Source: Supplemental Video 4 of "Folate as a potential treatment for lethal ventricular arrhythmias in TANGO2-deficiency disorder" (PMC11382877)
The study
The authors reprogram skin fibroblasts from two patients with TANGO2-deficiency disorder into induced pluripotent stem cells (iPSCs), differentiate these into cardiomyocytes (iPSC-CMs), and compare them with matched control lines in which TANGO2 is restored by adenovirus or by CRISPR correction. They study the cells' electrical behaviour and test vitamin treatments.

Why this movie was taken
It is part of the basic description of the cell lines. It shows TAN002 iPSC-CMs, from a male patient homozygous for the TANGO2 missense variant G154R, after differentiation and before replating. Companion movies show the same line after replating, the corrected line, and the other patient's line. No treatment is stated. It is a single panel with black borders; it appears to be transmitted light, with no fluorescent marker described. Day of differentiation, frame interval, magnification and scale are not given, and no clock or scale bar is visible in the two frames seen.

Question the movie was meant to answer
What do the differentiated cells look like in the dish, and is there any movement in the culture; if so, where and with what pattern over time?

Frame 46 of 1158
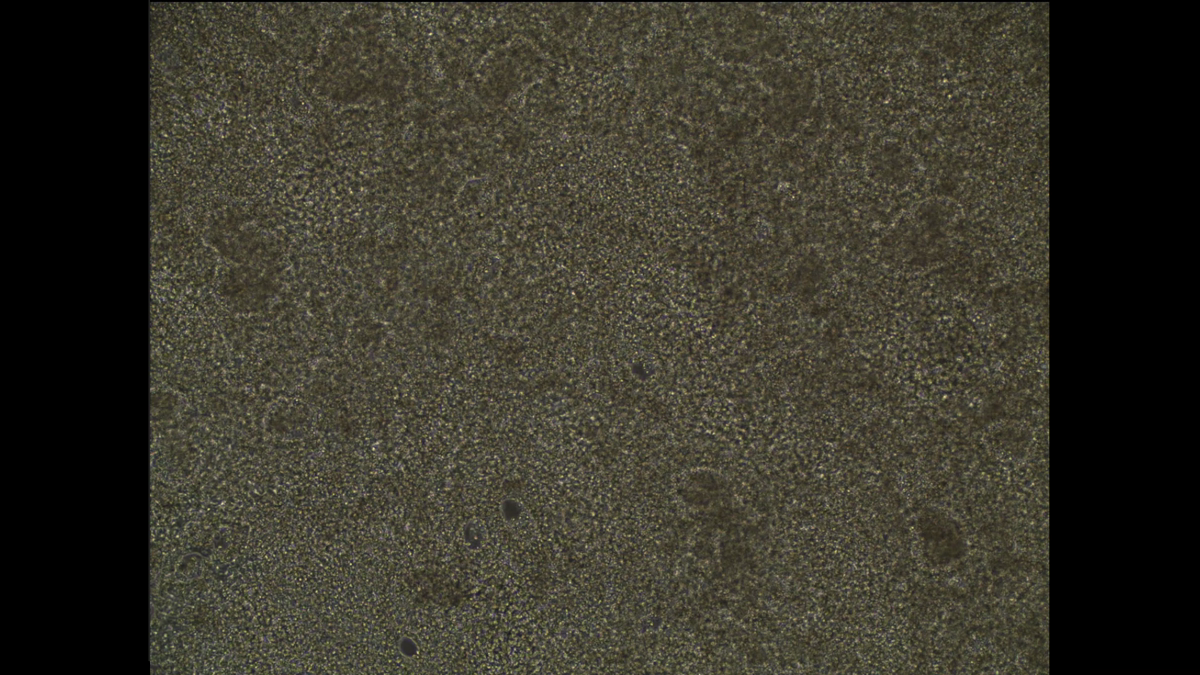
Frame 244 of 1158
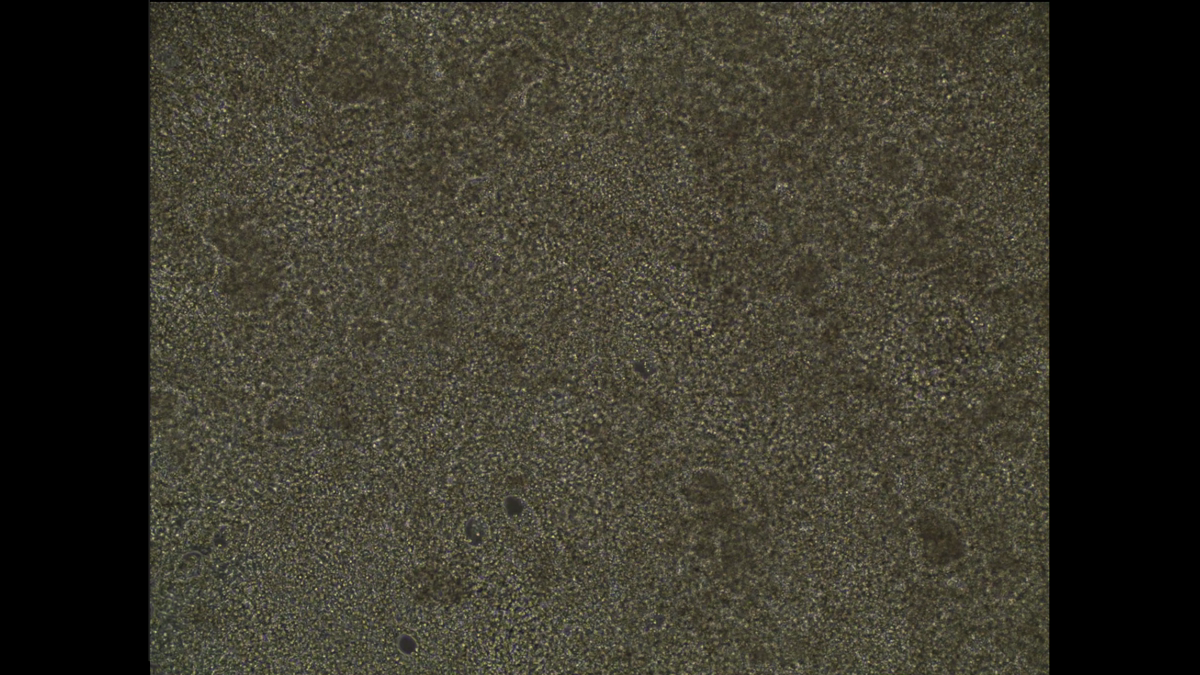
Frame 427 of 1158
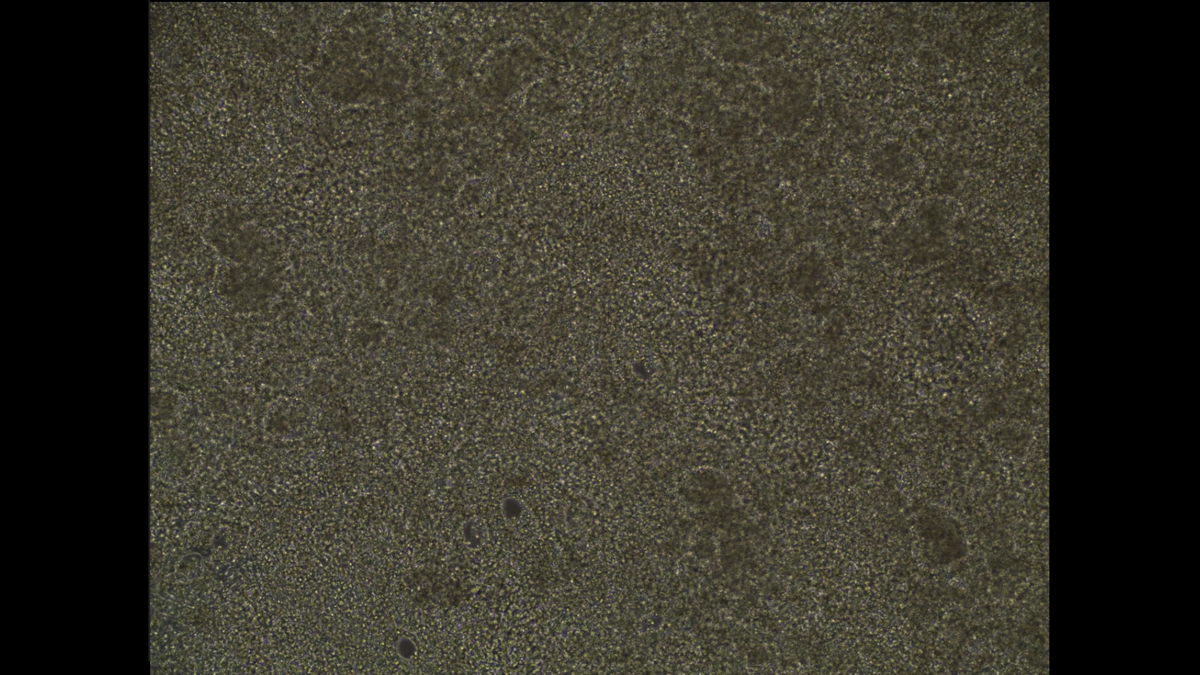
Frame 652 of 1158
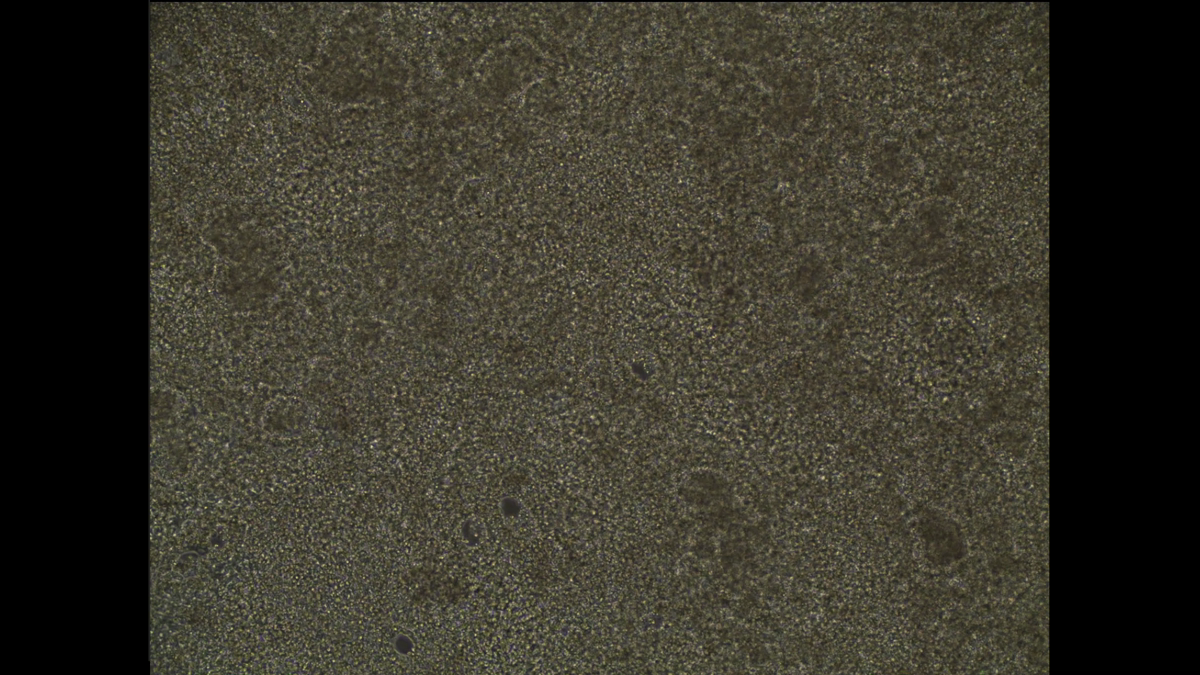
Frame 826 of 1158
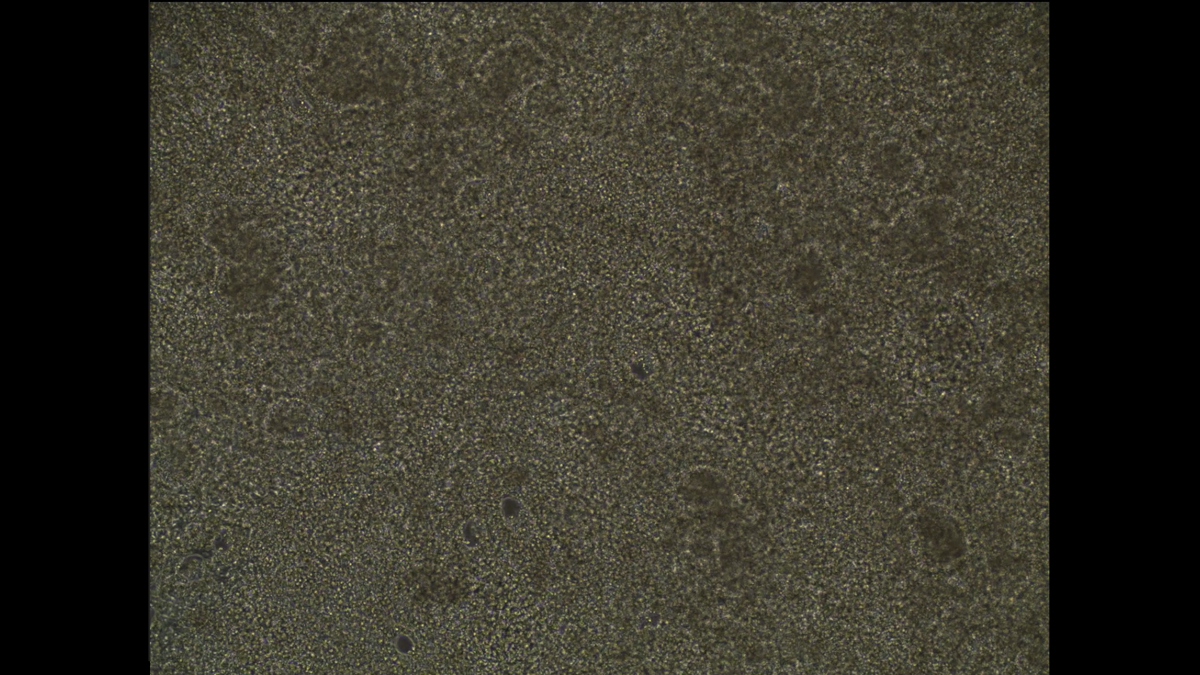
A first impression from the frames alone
The dominant source of the beat switches from lower left to lower right after the two fronts collide and the sheet pauses. Frames and notes: waves first run from lower left to right. The lower right then contracts before the left wave reaches it (about 363 and 405), contracts again near 439, and the fronts meet on the left around 453. The sheet is almost still at 481-503, and every later wave starts at lower right. Established: colliding waves annihilate in refractory tissue, and a faster source can reset and take over a slower one. Inference: either a faster lower-right focus captured the sheet, or the collision ended a circulating impulse. A lasting change of leading site within one short untreated recording goes beyond a description of cells that simply beat.

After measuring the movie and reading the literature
Beating heart-cell sheet changes where each beat starts
In one dish of patient-derived heart cells, contraction waves first circled the field, then led from the lower left, and after one early beat a source entering at the lower right led all 15 remaining beats.

What cannot be settled comes first: the film has no time scale, shows part of one dish, and was not paced or mapped for voltage. The change of leading site is seen; its cause is inferred.

The sheet contracts in travelling waves, and local strain gives the order in which regions fire. Between frames 214 and 405 the lower left leads 4 of 4 beats. At 427-438 the lower right fires first, the fronts meet on the left at 447-461, and the sheet is nearly still at 481-503. The lower right then leads 15 of 15 beats, the lower left following 26-42 file frames later. Onsets carry about 7 frames of error. A separate pattern-matching test puts the break near frame 500: patterns match at 0.79 within the late phase and 0.48-0.49 across the break.

The first reader missed the opening. For about two and a half turns contraction circulates clockwise, returning along the bottom in 2 of 2 unobscured turns. Its core lies low: the phase winding appears in 26 of 29 images on the best ring but in few on rings that stop higher. A premature lower-right beat at 185-188 meets this front, and inner rotation stops at about 201. The lower-left phase may still be the same circuit moved to the lower edge, since rings reaching that edge keep winding in 11-20 of 35 images. Collision ending a circuit therefore remains a live rival (0.25).

I favour capture by a faster lower-right source (0.55). Its last two full intervals were 45-46 against 55 at lower left, and 13 of 14 later intervals stay below 51. Against this, it was not faster two beats earlier, the lower left's lead did not shrink steadily (28, 40, 25, 16, -11), and the early beat with its long gap is unexplained. The source may itself be re-entry beyond the frame. A second standstill at 1043-1057 changed nothing, so a pause alone is not enough.

By the same test the corrected line keeps one pattern throughout (0.86), while the other patient's film has low recurrence (0.31) that noise could explain. Replated dishes are not testable. One dish per line allows no claim about TANGO2.

The source paper cites the movies only for spontaneous contraction; its arrhythmia data are unmapped field potentials. Spontaneous re-entry and alternating leading sites are known in rat monolayers (PMC4452796), and competing circulating waves in human rings (PMC7070090). This is a clear, unreported instance of known behaviour.

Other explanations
(a) Off-view or edge re-entry is the lower-right source (about 0.3; can coexist with capture). For: circulation is seen at 1-195; at 671-691 contraction descends the right edge into the corner and the cycle drops from 49 to 36. Against: seen descending once; most later waves run up that edge.
(b) Collision ended a circulating impulse (the reader's alternative), about 0.25. Against: rotation inside the inner rings stops at about 201, some 250 frames before the switch. For: rings reaching row 18 still read -1 in 11-20 of 35 images at 196-440 but 2-7 of 102 after 440, and strain patterns of phases 1 and 2 are not well separated (0.65, 0.58, 0.54). The lower-left phase may be the same circuit with its core at or below the lower edge.
(c) One unchanged source entering by another route, about 0.07. Against: two separate fronts in view at 405-461.
(d) Stage, medium or splice artefact, about 0.03. Against: strain is local and image spacing stays regular through the pause.
(e) Effect of the TANGO2 variant: cannot be judged with one dish per line.

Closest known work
Nearest: PMC4452796 (opened, passages). Neonatal rat monolayers, calcium mapping: spontaneous re-entry around a core, and several initiation sites taking turns driving one monolayer. Same: both ingredients, untreated sheets. Differs: rat cells, dye mapping; in the passages read I did not see one recording pass from rotation to one leading site and then another. What is left as new is only that sequence, in a human TANGO2-deficient iPSC sheet, read from label-free strain.
PMC7070090 (opened, passages): spontaneous re-entrant waves in human iPSC heart-cell rings; in their model waves initiate, disappear, collide, and one mode remains. Differs: moulded rings, not an open sheet.
Seen only as abstract openings: PMC8007783, PMC7770336. Source paper PMC11382877 opened.

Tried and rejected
Raw displacement and speed maps alone: they mix contraction, relaxation and passive pulling. Beat-by-beat plane fits: usable at 299-629 in the main movie, R2 near zero for many later beats, and noisy even in regular Video 6 (mean map correlation 0.34), so replaced by the recurrence test. Winding on the outermost ring gives spurious -2, -3 and +1 values; ring sensitivity is reported rather than one chosen ring. The claim that the lower-left lead shrank steadily was dropped (28, 40, 25, 16, -11). The idea that a pause is enough to cause a switch was rejected (1043-1057). Stepwise kymograph comes from repeated images, not biology.

